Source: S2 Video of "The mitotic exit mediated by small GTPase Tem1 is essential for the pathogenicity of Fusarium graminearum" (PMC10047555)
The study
The authors delete the genes FgTEM1, FgBUB2 and FgBFA1, whose yeast counterparts act in the mitotic exit network, and examine growth, spore formation, septa, nuclei, toxin production and plant infection.

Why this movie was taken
It is the wild-type (strain PH-1) reference for two companion movies of the FgBUB2 and FgBFA1 deletion mutants. It shows a living hyphal tip expressing histone H1 fused to GFP, which marks nuclei (green). Three stacked panels show the same field: top, GFP merged with transmitted light; middle, GFP alone (small label reads FITC); bottom, transmitted light alone. The hyphal tip is at the right. The printed clock runs from 0.072 to 174.185 s over 43 frames, about 4.1 s apart if evenly spaced. Scale bar 10 µm. Culture conditions for the filming are not stated.

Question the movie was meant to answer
How are nuclei arranged in a wild-type hyphal tip, and how, if at all, do their positions and shapes change over about 3 min?

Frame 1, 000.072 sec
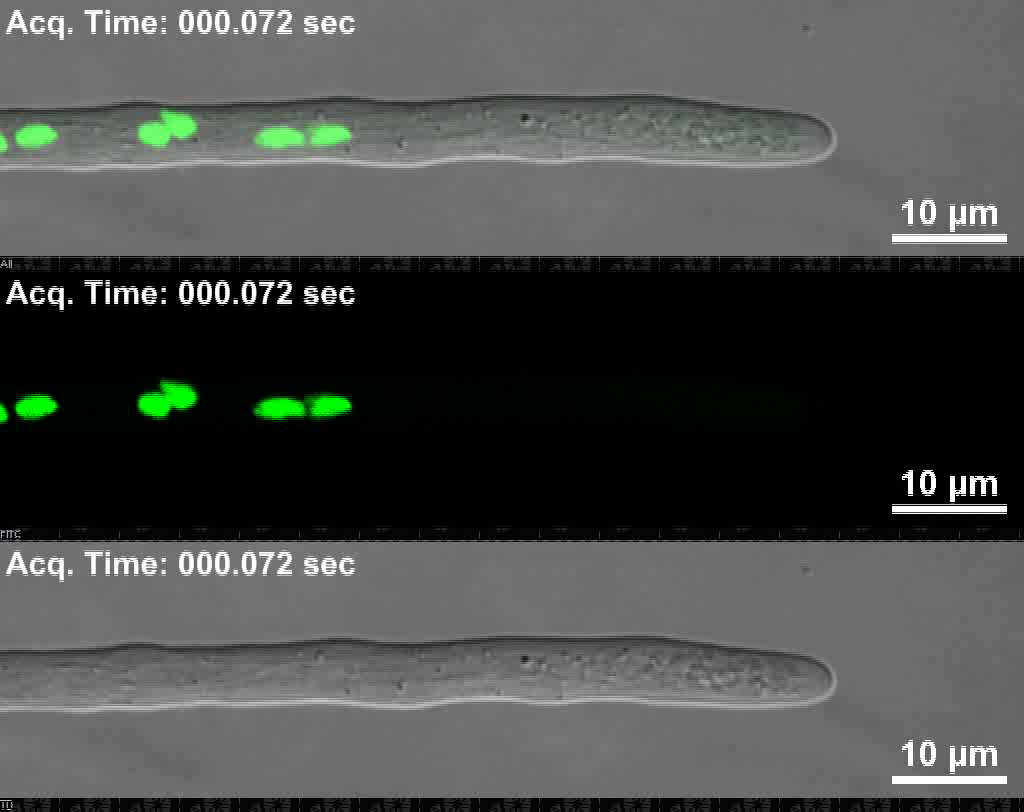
This hypha is a walled, multinucleate tube about 5-6 µm wide that extends only at its apex. In filamentous fungi generally, vesicles travel along microtubules and actin to the tip, where they deliver membrane and wall material. Motors, microtubules and cytoplasmic flow carry the nuclei forward behind it, and mitosis adds more. Histone H1-GFP sits on chromatin, so it reports where each nucleus lies and its shape. The signal is clipped over much of each nucleus, which hides chromatin texture, so condensation can be judged only from nuclear size and outline. The yeast counterparts of Bub2 and Bfa1 hold Tem1 inactive until the spindle is properly positioned, linking nuclear division to mitotic exit and cytokinesis (PMC4450052). This wild-type hypha sets the baseline of nuclear spacing and movement for judging the mutants.

At the start, five whole nuclei and part of a sixth lie in file, well back from the apex. The leading one stops about 42 µm short of the tip, leaving an apical zone of granular, organelle-rich cytoplasm. The nuclei are smooth ovals about 3-4.5 µm long, mostly aligned with the hypha, as expected if they are in interphase and under axial pull. Four sit as two close pairs, one overlapping. They could be recent sisters or simply neighbours that have drifted together; one frame cannot tell. No septum is evident, so they probably share one compartment.

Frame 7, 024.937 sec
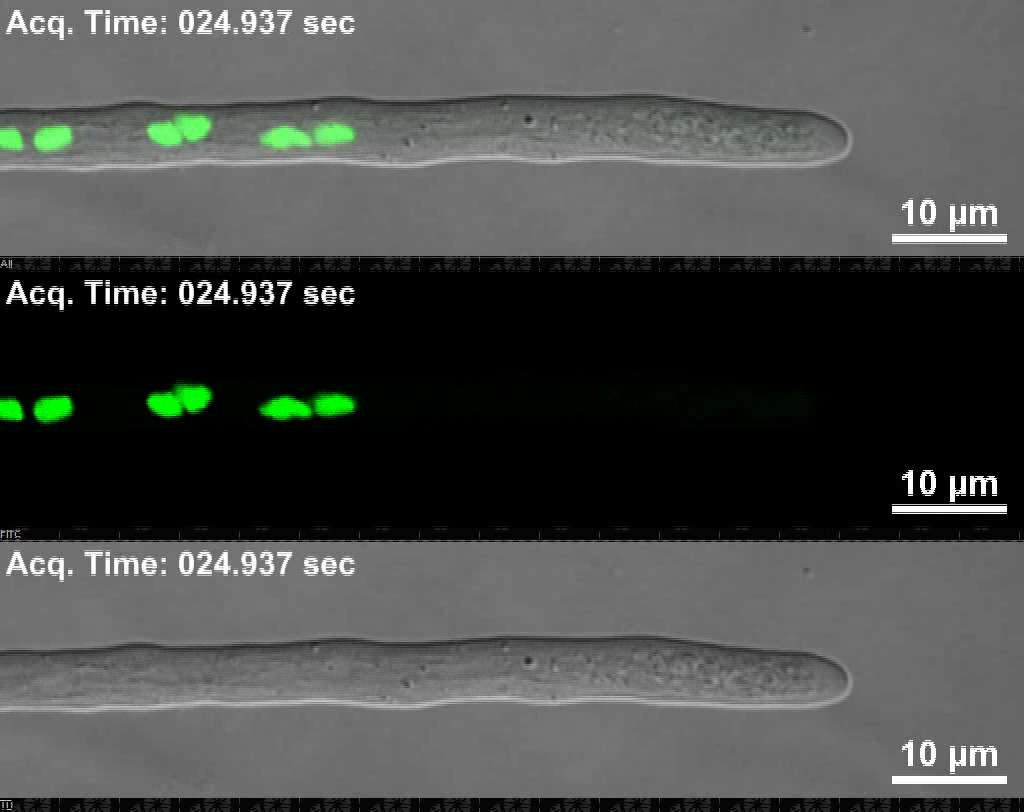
The hypha is actively extending, and its nuclei advance at individual speeds. The apex adds about 1.3 µm in 25 s (roughly 3 µm/min), while the contours of the older wall stay put, so this is growth at the tip rather than a shift of the whole hypha. The two rearmost nuclei move forward about as far as the tip does, but the leading pair gains only about 0.4 µm. The nuclear file is therefore compressing, and the nucleus-free apical zone lengthens slightly, to about 43 µm.

Uniform cytoplasmic flow alone would not readily give such unequal steps. Local pulling by motors on microtubules, probably attached at each nucleus's spindle pole body, fits better, although flow can also vary across the tube. The nuclei deform as they go: in the overlapping pair, the front nucleus loses its peaked outline and slides ahead, the rear member of the leading pair tapers, and the nucleus behind the pairs becomes blockier. Histone H1-GFP shows no condensation or chromatin splitting, which supports interphase nuclei reshaped by movement, not mitosis.

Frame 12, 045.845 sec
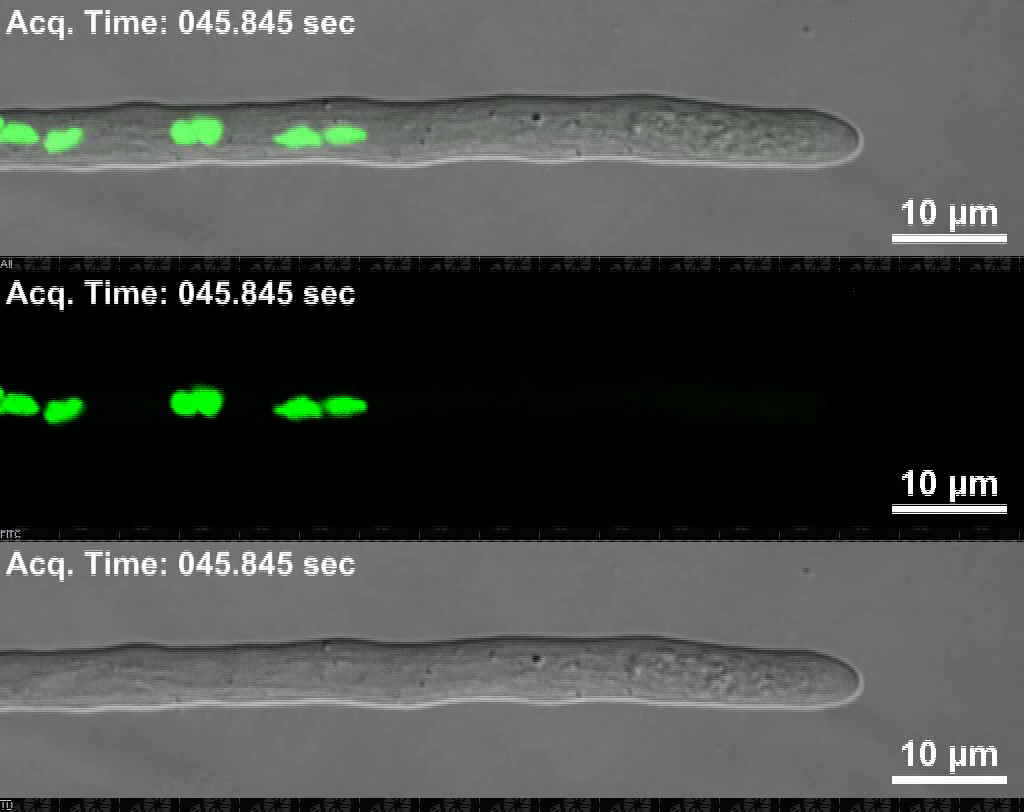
The hypha keeps extending, adding roughly 1 µm in 21 s, slightly slower than before (about 2.8 against 3.3 µm/min). Its leading nuclei now keep pace, so the nucleus-free apical zone holds at about 43 µm, and the earlier lag was a temporary variation in speed rather than a lasting compression of the file.

The middle pair shows the most individual movement. Its rear nucleus advances nearly twice as far as its partner, so the two stack more tightly and the gap behind them widens. The rearmost visible nucleus likewise closes on the one ahead. A large dark granule ahead of the nuclei moves only about 0.6 µm, which again argues against uniform flow carrying everything, though flow may contribute.

The leading nucleus slims and the one behind the pairs tilts and tapers forward, probably reflecting microtubule-based pulling against cytoplasmic drag. Histone H1-GFP still shows whole, smooth nuclei without condensation or splitting. The middle pair is converging, the opposite of anaphase separation.

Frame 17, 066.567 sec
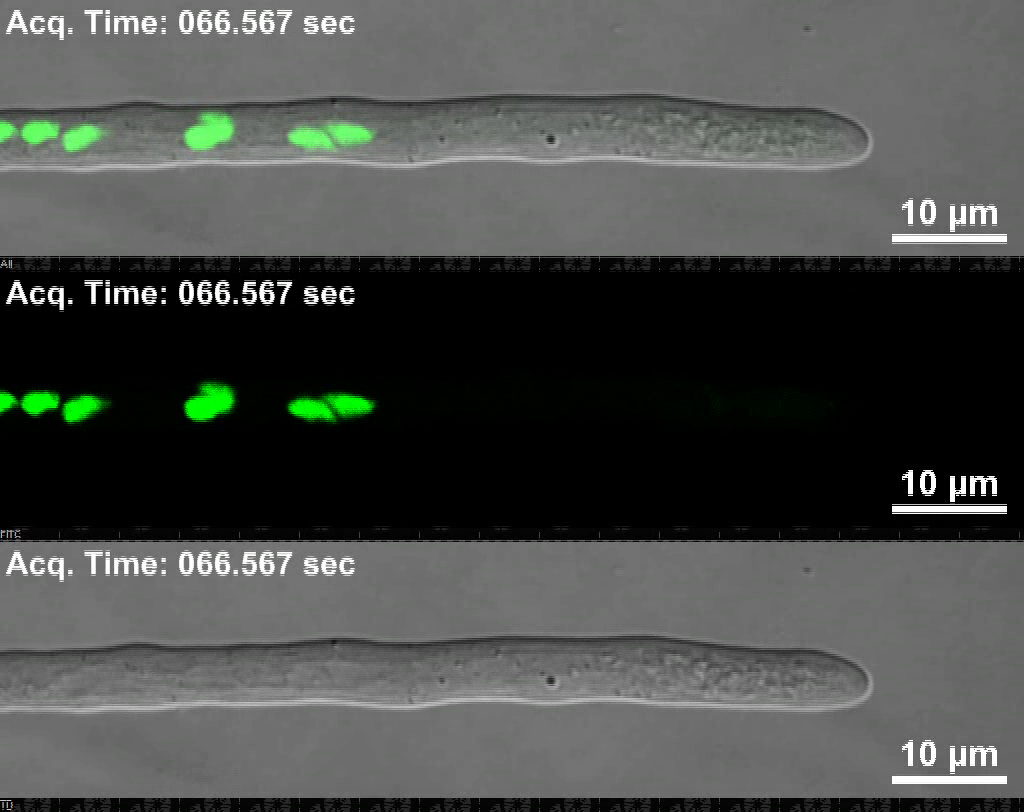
The rear nuclei are catching up: the two behind the pairs advance about 1.7 µm in 21 s, roughly twice the 0.8 µm gained by the apex. The leading nucleus roughly matches the tip, so the nucleus-free apical zone stays near 43 µm while the file behind tightens. Part of a seventh nucleus now enters from the older hypha.

Both pairs are sliding past each other rather than separating. In the middle pair, the rear nucleus moves alongside its partner, which shifts toward the side wall and looks dimmer, probably because it has tilted or left focus. In the leading pair, the rear nucleus wedges obliquely beneath the front one, yet a dark seam shows they remain distinct. The nucleus behind the pairs draws out a faint forward point about 1 µm long, which may mark where a motor-driven microtubule pulls on it.

The dark granule makes a diagonal hop in the first 12 s, about 2 µm across the hypha and more than 1 µm forward. A burst this fast and oblique suggests motor transport or a local eddy rather than steady axial flow. Histone H1-GFP still shows no condensation or splitting.

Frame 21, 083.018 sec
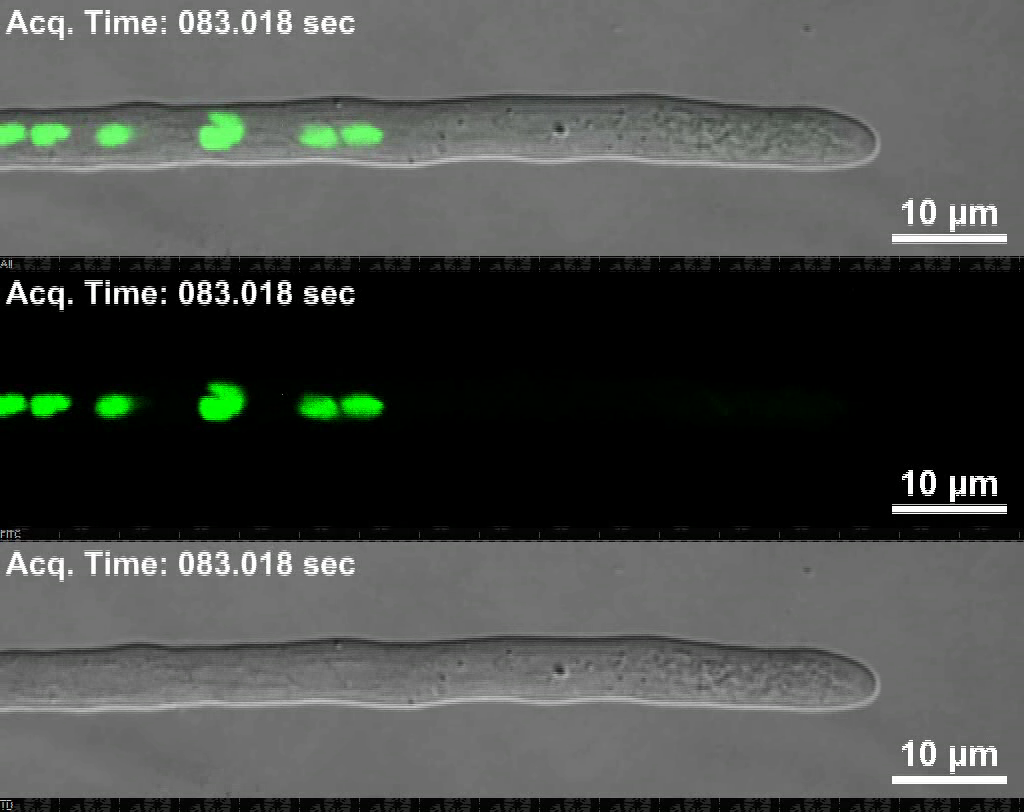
The nucleus behind the two pairs breaks away from its follower and runs forward on its own. It covers nearly 3 µm in 16 s, more than four times the apex's 0.6 µm, while the nucleus just behind gains only about 0.8 µm. It moves in steady steps, and the faint histone H1-GFP point ahead of its rounded body lengthens early in the run from about 1 µm to a dim thread of 1.6-1.8 µm. A front that stretches as the nucleus speeds up strengthens the case for a pull there, probably by motors on microtubules at the spindle pole body, since flow would hardly favour one of two neighbours so strongly.

The leading pair rotates out of its oblique wedge into an end-to-end file, so that overlap was transient; its front nucleus roughly keeps pace with the tip, holding the nucleus-free apical zone near 43 µm. The middle pair packs tighter, one nucleus capping the other as a hook. The rear member of the leading pair blurs, probably from a focus shift. No nucleus condenses or splits, so these movements remain consistent with interphase migration.

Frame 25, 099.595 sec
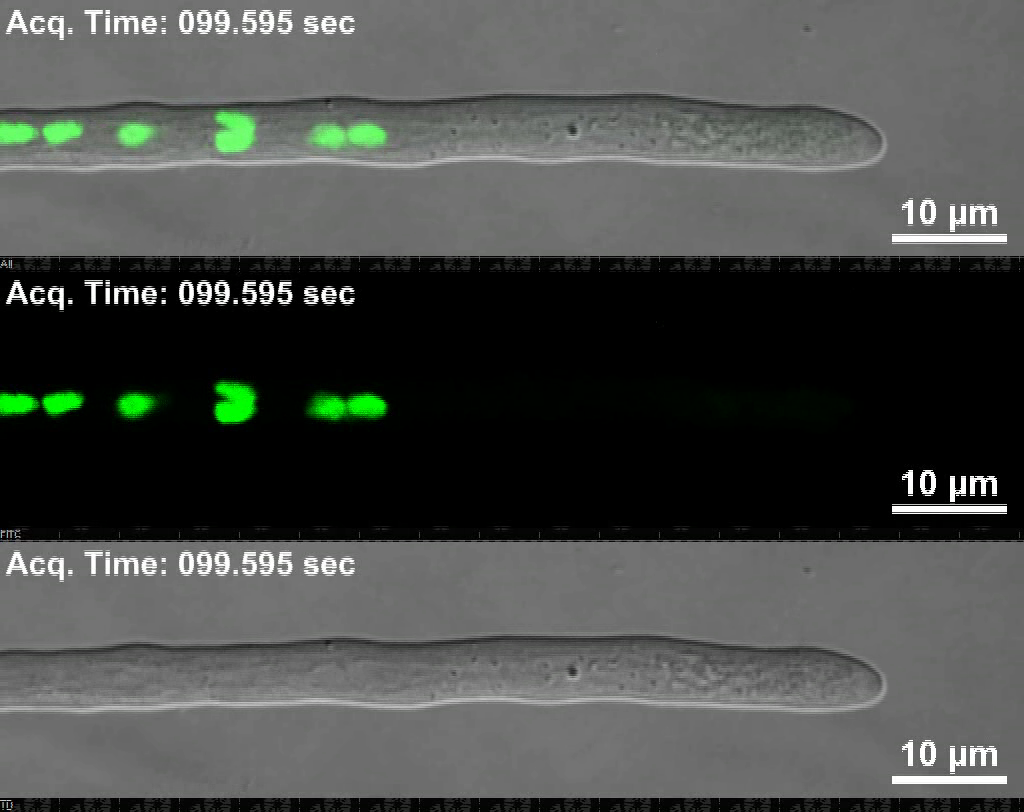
The nuclei keep advancing at separate speeds, and most now outpace the apex, which adds only about 0.6 µm in 17 s. Apical growth has slowed to about 2 µm/min, from about 3.3 µm/min at the start. The nucleus behind the pairs still runs fastest, at about 1.9 µm, although it has slowed. It keeps its faint forward point and continues to leave its follower behind, consistent with a sustained pull at its front.

The middle pair comes abreast: its lower lobe gains at least 1.4 µm, twice the upper lobe's advance or more, turning the hook into a C with a rearward cleft. This probably reflects two nuclei overlapping in projection, since the body shortens along the hypha instead of pulling apart. The rear member of the leading pair, still blurred, closes on its nearly tip-paced partner, so the nucleus-free zone stays near 43 µm.

The dark granule moves about 1.1 µm, close to the nucleus behind the runner, so shared cytoplasmic flow may contribute alongside individual pulls. Histone H1-GFP shows no mitotic condensation or separation.

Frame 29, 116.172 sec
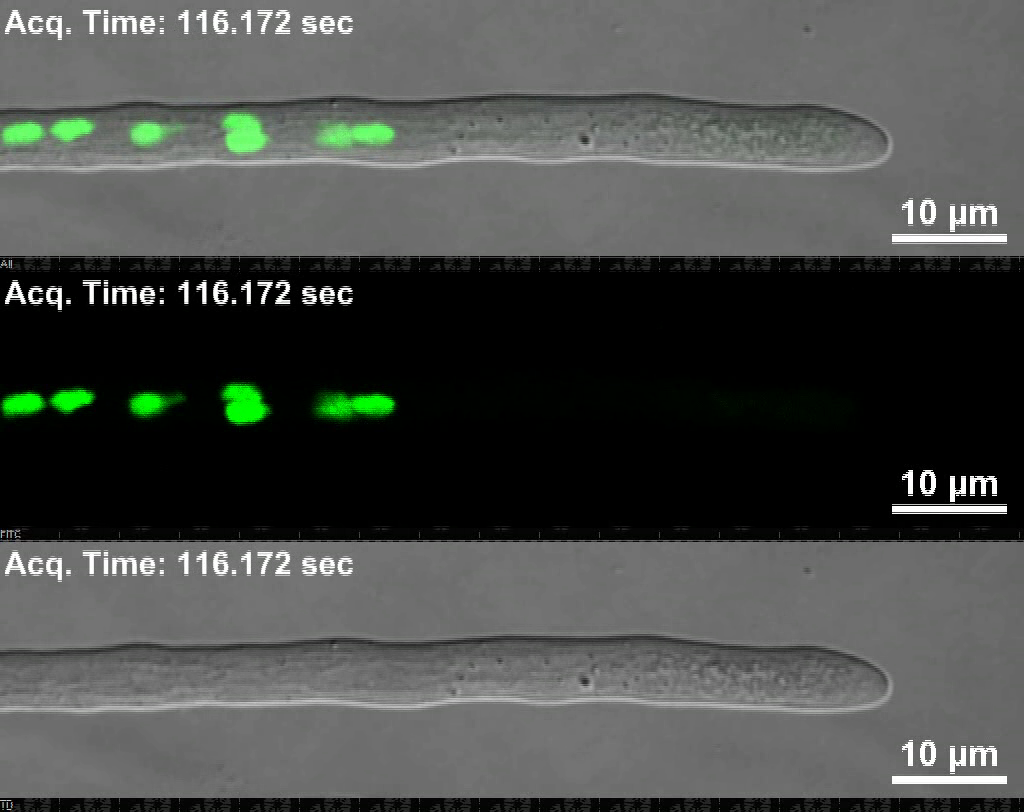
The nucleus behind the pairs slows, and the thread at its front becomes distinct. Its body covers about 1.1 µm in 17 s, down from 1.9 µm, while the dim extension ahead of it brightens into a clear histone H1-GFP thread, nearly 2 µm long and at first angled toward one side wall. The extension was already about 1.4 µm long, so most of this change is brightening, probably from more chromatin entering it or the thread coming into focus, with only modest further stretching. In yeasts, interphase centromeres cluster at the spindle pole body (PMC4096926, PMC9616734); if that holds here, a motor pull there would draw chromatin forward while the bulky body lags against drag.

In the middle pair, the lower nucleus gains about 1.1 µm, about twice its partner's advance, and now leads slightly with a small forward point. The rearward cleft closes and front and back notches appear, which strengthens the reading of two nuclei sliding past each other.

The leading pair keeps pace with the apex, which adds about 0.5 µm, so the nucleus-free zone stays near 43 µm. The dark granule moves twice that far forward and also sideways, so other transport contributes. The seventh nucleus is now fully visible, and none shows mitotic condensation.

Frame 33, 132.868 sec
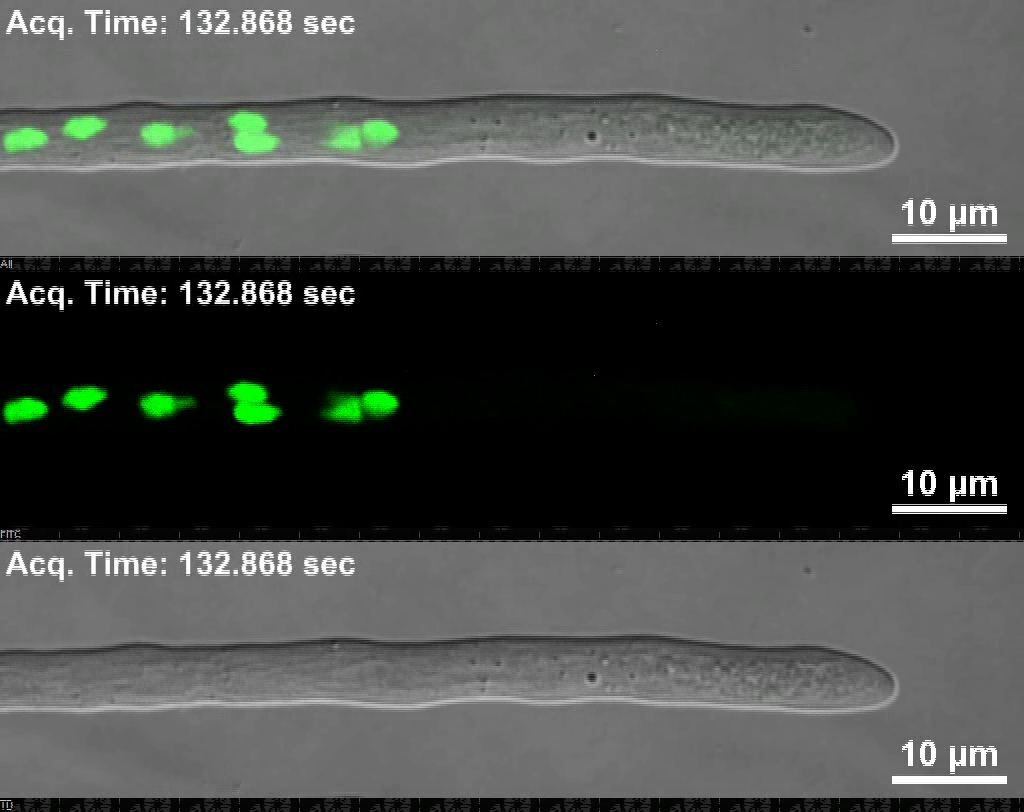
The middle pair now resolves into two whole nuclei, one passing the other. The lower nucleus gains nearly 1 µm in 17 s, well ahead of its upper partner's 0.5-0.6 µm. It now leads by nearly 1 µm, with a clear notch at each end. This supports separate pulls on two neighbours rather than one nucleus dividing.

The nucleus behind them moves without changing its stretch. Body and histone H1-GFP thread both move forward about 1 µm, so the thread stays a little under 2 µm long, as expected if the front is pulled steadily and the body is towed at the same speed.

The leading nucleus shortens and rounds, mostly in the last 8 s, perhaps because its pull slackens or it rotates. Its follower becomes a wedge and presses toward the opposite side wall. The rearmost nucleus tilts but gains only about 0.3 µm, while the next one moves about 1.1 µm, so motion remains individual.

The apex and the dark granule each advance about 0.5-0.6 µm, and the nucleus-free zone holds at 43-44 µm. No nucleus shows mitotic condensation.

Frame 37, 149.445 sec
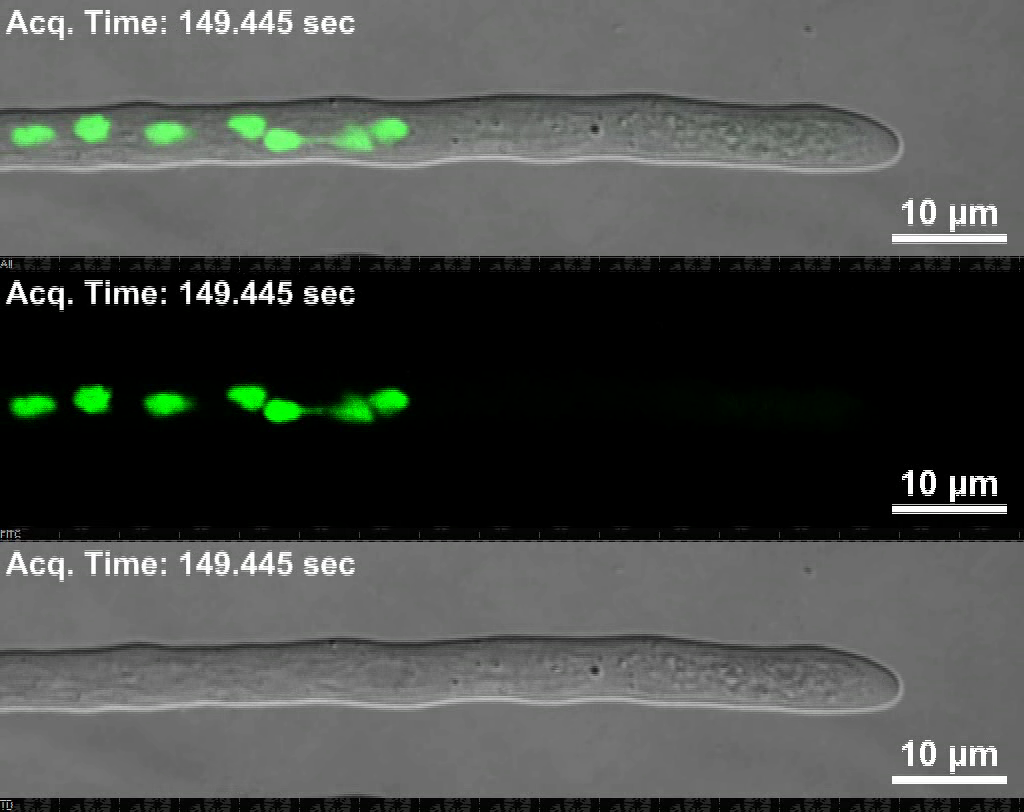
The lower nucleus of the middle pair breaks away from its partner. Its body accelerates, covering about 2.2 µm in 17 s with the biggest step last, while the upper nucleus barely moves. Its short forward point grows into a histone H1-GFP thread about 2 µm long, mostly in the last 8 s, reaching the tapered rear of the leading pair. As in the nucleus behind, a forward point came first and the thread then lengthened as the body ran, which fits a motor pull at the spindle pole body towing chromatin ahead of the bulky body.

The link resembles an anaphase bridge, but it grew out of one nucleus and the bodies it spans are drawing closer, so division is unlikely. Contact may only be overlap in projection.

The nucleus behind takes up about half of its own thread: the thread tip stays put while the body advances about 0.8 µm and lengthens, so its pull has probably slackened. One rear nucleus rounds up, showing that deformation is reversible. The leading nucleus gains about 0.8 µm, twice the apex's 0.4 µm, so the nucleus-free zone shortens slightly but remains near 43 µm.

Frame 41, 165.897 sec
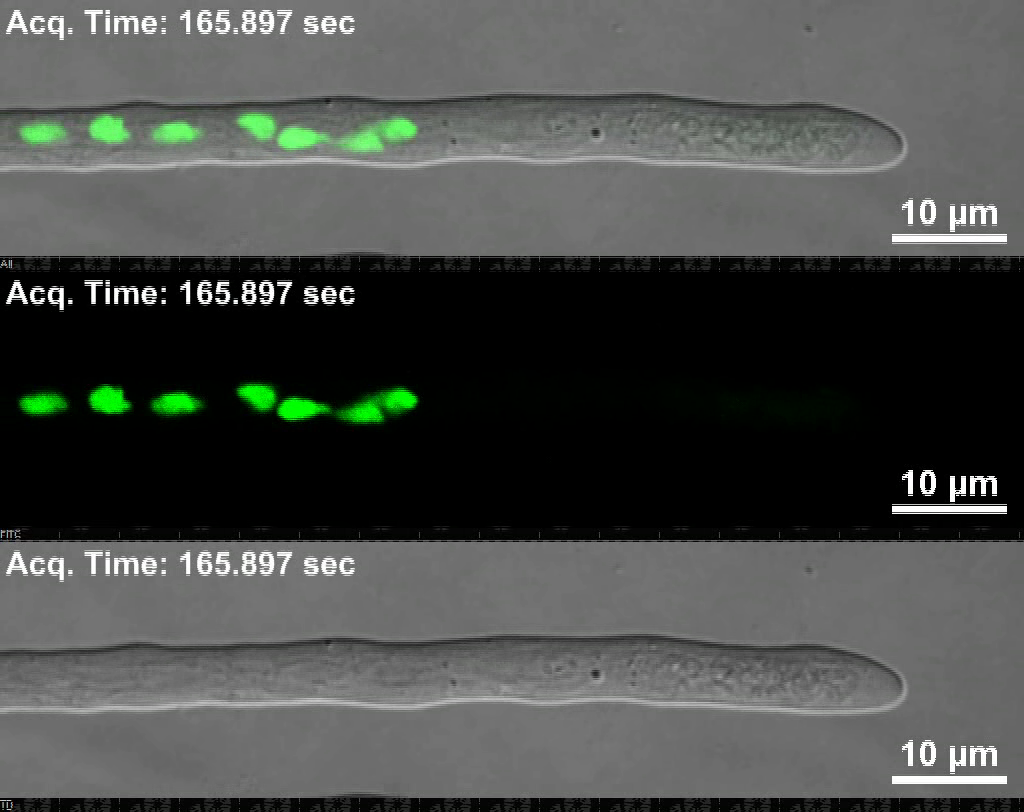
The lower nucleus of the middle pair catches up with its own thread. Its body advances about 1.3 µm in 16 s while the thread tip gains only about 0.6 µm, so the histone H1-GFP thread shortens from about 2 µm to 1 µm or less and thickens at its base. A dim seam still separates its tip from the leading pair, and the two bodies have drawn closer. This is evidence against an anaphase bridge: the chromatin returns to one nucleus, and the contact is probably overlap in projection. A slow thread tip with the body being drawn in would fit a nearly paused spindle pole body and a relaxing nuclear envelope.

Its former partner, nearly stalled before, resumes at about 0.9 µm and points obliquely forward. The second nucleus from the rear moves fastest, about 1.4 µm, and grows a small forward knob, perhaps an early sign of a new pull.

All the nuclei outpace the apex, which adds only about 0.3 µm, roughly a third of its initial rate. The dark granule moves only about 0.1 µm, which again favours pulling over bulk flow. No nucleus condenses or divides.

